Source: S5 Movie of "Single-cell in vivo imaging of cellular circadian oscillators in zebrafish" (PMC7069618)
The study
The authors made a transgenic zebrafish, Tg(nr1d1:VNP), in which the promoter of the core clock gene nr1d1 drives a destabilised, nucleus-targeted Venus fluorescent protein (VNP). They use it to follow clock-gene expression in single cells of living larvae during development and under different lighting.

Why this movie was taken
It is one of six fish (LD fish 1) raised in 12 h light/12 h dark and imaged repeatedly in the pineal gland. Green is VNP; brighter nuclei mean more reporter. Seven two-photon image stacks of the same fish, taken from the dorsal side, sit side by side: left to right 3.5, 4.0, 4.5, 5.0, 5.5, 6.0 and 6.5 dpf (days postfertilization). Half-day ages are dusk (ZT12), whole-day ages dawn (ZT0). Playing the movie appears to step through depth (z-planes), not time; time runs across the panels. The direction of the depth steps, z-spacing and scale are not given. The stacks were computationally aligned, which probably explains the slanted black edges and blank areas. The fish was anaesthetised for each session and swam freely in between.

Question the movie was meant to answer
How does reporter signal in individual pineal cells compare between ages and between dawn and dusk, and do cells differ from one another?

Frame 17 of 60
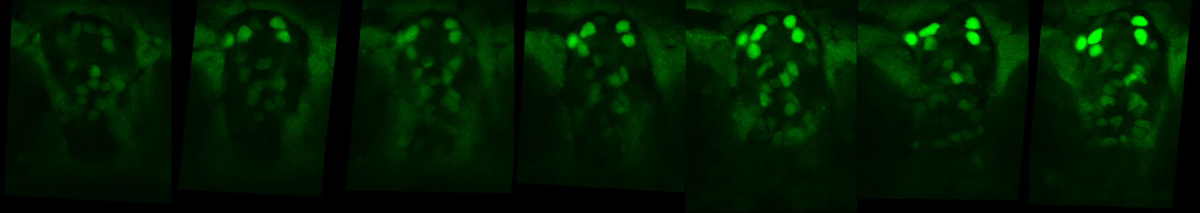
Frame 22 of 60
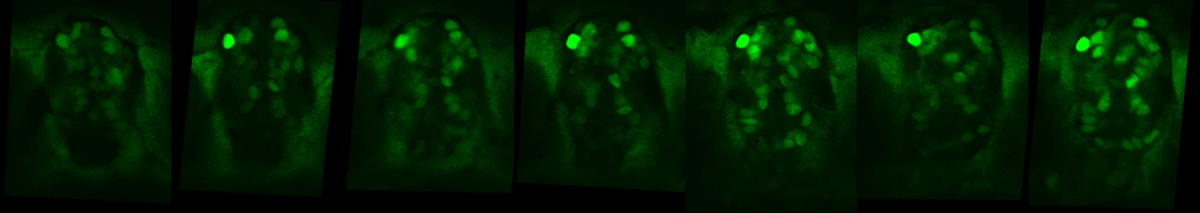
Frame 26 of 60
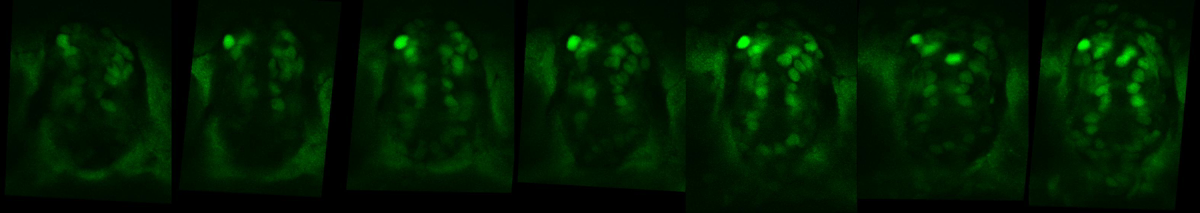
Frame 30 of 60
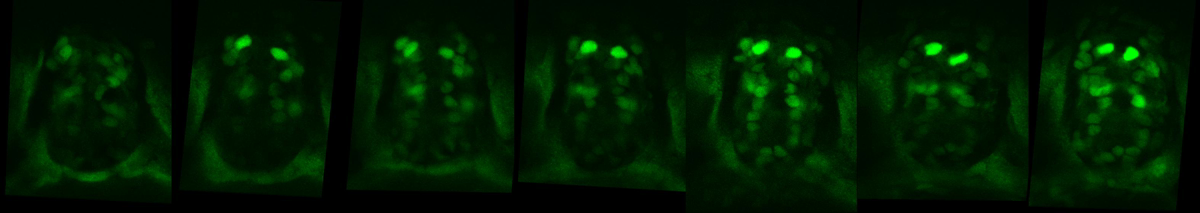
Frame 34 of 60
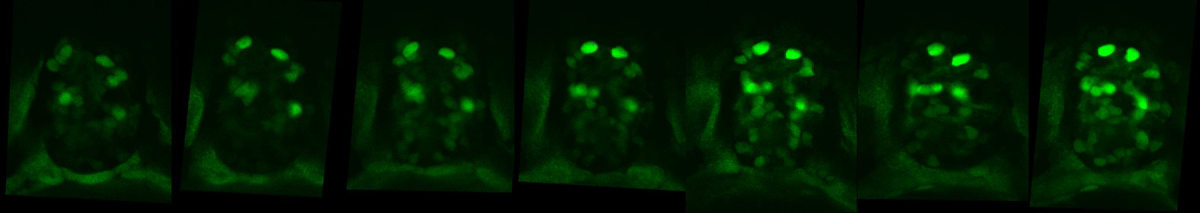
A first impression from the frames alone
Dusk-high cells are concentrated at the end opposite the always-bright cells. Seen: a nearly continuous arc of nuclei closes the far end at 5.5 and 6.5 dpf (dusk) but is much weaker at 5.0 and 6.0 dpf (dawn), while the strongest nuclei at the other end stay bright at all four ages. Flanking tissue at 6.0 dpf is not obviously dimmer than at the adjacent dusks. The notes call these two populations, but the frames suggest an end-to-end gradient in apparent swing. Inference: cell type, birth order or local light input may vary along this axis and set oscillator amplitude or baseline. Saturation of the strong cells could exaggerate the gradient.

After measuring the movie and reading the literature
Dusk brightening occurs throughout the pineal gland
In this one young zebrafish, cells along the whole pineal gland roughly double in brightness by dusk, and one end looks steadier mainly because most of the very brightest cells, too bright for the movie to show any swing, lie towards it.

Two needed tests could not be run: raw unclipped intensities and cell-type markers in this fish. What follows rests on 8-bit movies.

Seen: the far arc of the pineal gland brightens at dusk and fades at dawn, while the strongest nuclei at the other end look constant. Is swing therefore greater at the far end?

I matched nuclei between ages and compared 6.0 dpf dawn with the dusks either side. In LD fish 1, 50 of 54 unclipped nuclei brighten at dusk by more than 0.3 log2: 7/8 near, 18/21 middle, 25/25 far. None of 14 clipped nuclei does. Detecting cells at dawn, to avoid favouring dusk-bright cells, gives 35 of 38 and 0 of 12. Clipped nuclei lie nearer the bright end; with them position correlates with swing (rho 0.41), without them not significantly (0.21, p=0.12). So dusk-high cells are found all along this gland.

Measurements against this: the residual trend in this fish is mostly far-high, and reaches significance at 4.0 dpf (rho 0.37, p=0.007, unadjusted); a gradient of 0.5 log2 would be missed 38% of the time. Fish 5 shows a gradient with dusk detection (r 0.37, p=0.004), fish 3 and 4 do not. With dawn detection it is significant in none of four fish; the dark-raised fish, which should not oscillate, shows an opposite "effect" as large as fish 5's under dusk detection. Flanking tissue in fish 1 slopes the same way as the claim, so tilt may contribute. "LD fish 2" duplicates fish 1 in the comparisons made and was not counted.

I first thought swing simply falls with brightness. That relation appears in four of four LD fish in one analysis, but also in the dark-raised fish, and fades with dawn detection. I therefore withdraw it as my own result. The paper reports such a relation from its raw data (Fig 4i,j), and rod-like cells that stay high and flat (Fig 3f). Whether the clipped cells here are rod-like is untested. Before clipping, the brightest cells of fish 1 showed no dawn dip, but those of fish 3, 4 and 5 did, so steadiness beyond clipping is shown in one fish of four.

The authors say no cells saturated; the movie clips, and I cannot tell whether in detector or display. None of Figs 1-5 plots swing against position. The cell table in S2 Data could settle it. A positional gradient as the explanation stands at about 10%.

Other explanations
1. True end-to-end gradient of oscillator amplitude (first reader), about 10%. For: fish 5 (18/22 far cells above 0.3 against 5/12 near; r 0.37 in a check, only 0.24, p=0.07 for 6.0 dpf alone); main fish at 4.0 dpf, rho 0.37, and fish 5 0.59, both unadjusted. Against: 0 of 4 LD fish significant with dawn detection; pooled r 0.07, though the fish disagree (Q=11.4 on 3 df), so the pool is weak; fish 3 is significantly reversed when depth is included (-0.38, p=0.005). The DD fish gives a positional "effect" of similar size.
2. Saturation only, bright cells swing like the rest, about 10%. For: 0/14 clipped cells swing; bright cells in fish 3, 4 and 5 did swing at 4.0 dpf. Against: no dip before clipping in the main fish.
3. Remounting tilt or depth attenuation alone, about 5%. For: flanking slope in the same direction in the main fish and fish 3 (0.51). Against: flanking swing is 0.20 or less against about 1.0 in nuclei. It may contribute.

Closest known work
PMC7069618 (source, opened): same cells; already reports dusk-high swing in most cells, steady high rod-like cells and low relative amplitude at high baseline. Left over: only the layout, that clipped cells of one fish lie nearer one end and swing occurs along the whole axis.
PMC4958332 (opened, keyword passages): pineal rods, cones and projection neurons, and anterior-posterior transcription factor domains at 24 hpf. Differs: parapineal fate, no clock reporter.
PMC4009245, PMC5147766, PMC7881645, PMC4570685: not opened; abstract openings only, none mentions a positional map of clock amplitude.

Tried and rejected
Rejected: S6 as a replicate (r=1.0 at five depths, same grey values). Withdrawn after the dawn-detection and DD checks: my earlier headline that swing follows brightness in all fish. Two scripts returned no output and were replaced by local block matching. Difference-of-Gaussian contrast was tried beside background-subtracted intensity: no significant positional effect in the main fish; by that measure the near third swings most (1.32, 0.98, 1.04). Fish 5 stays positive by both measures.
Tests the claim needs that could not be run: unclipped raw 12-bit intensities, and rod, cone or projection-neuron markers in the same fish. Limits: masks drawn by hand; one image axis; anatomical direction of the ends not established; one DD fish; LD fish 6 and the xops fish not opened.

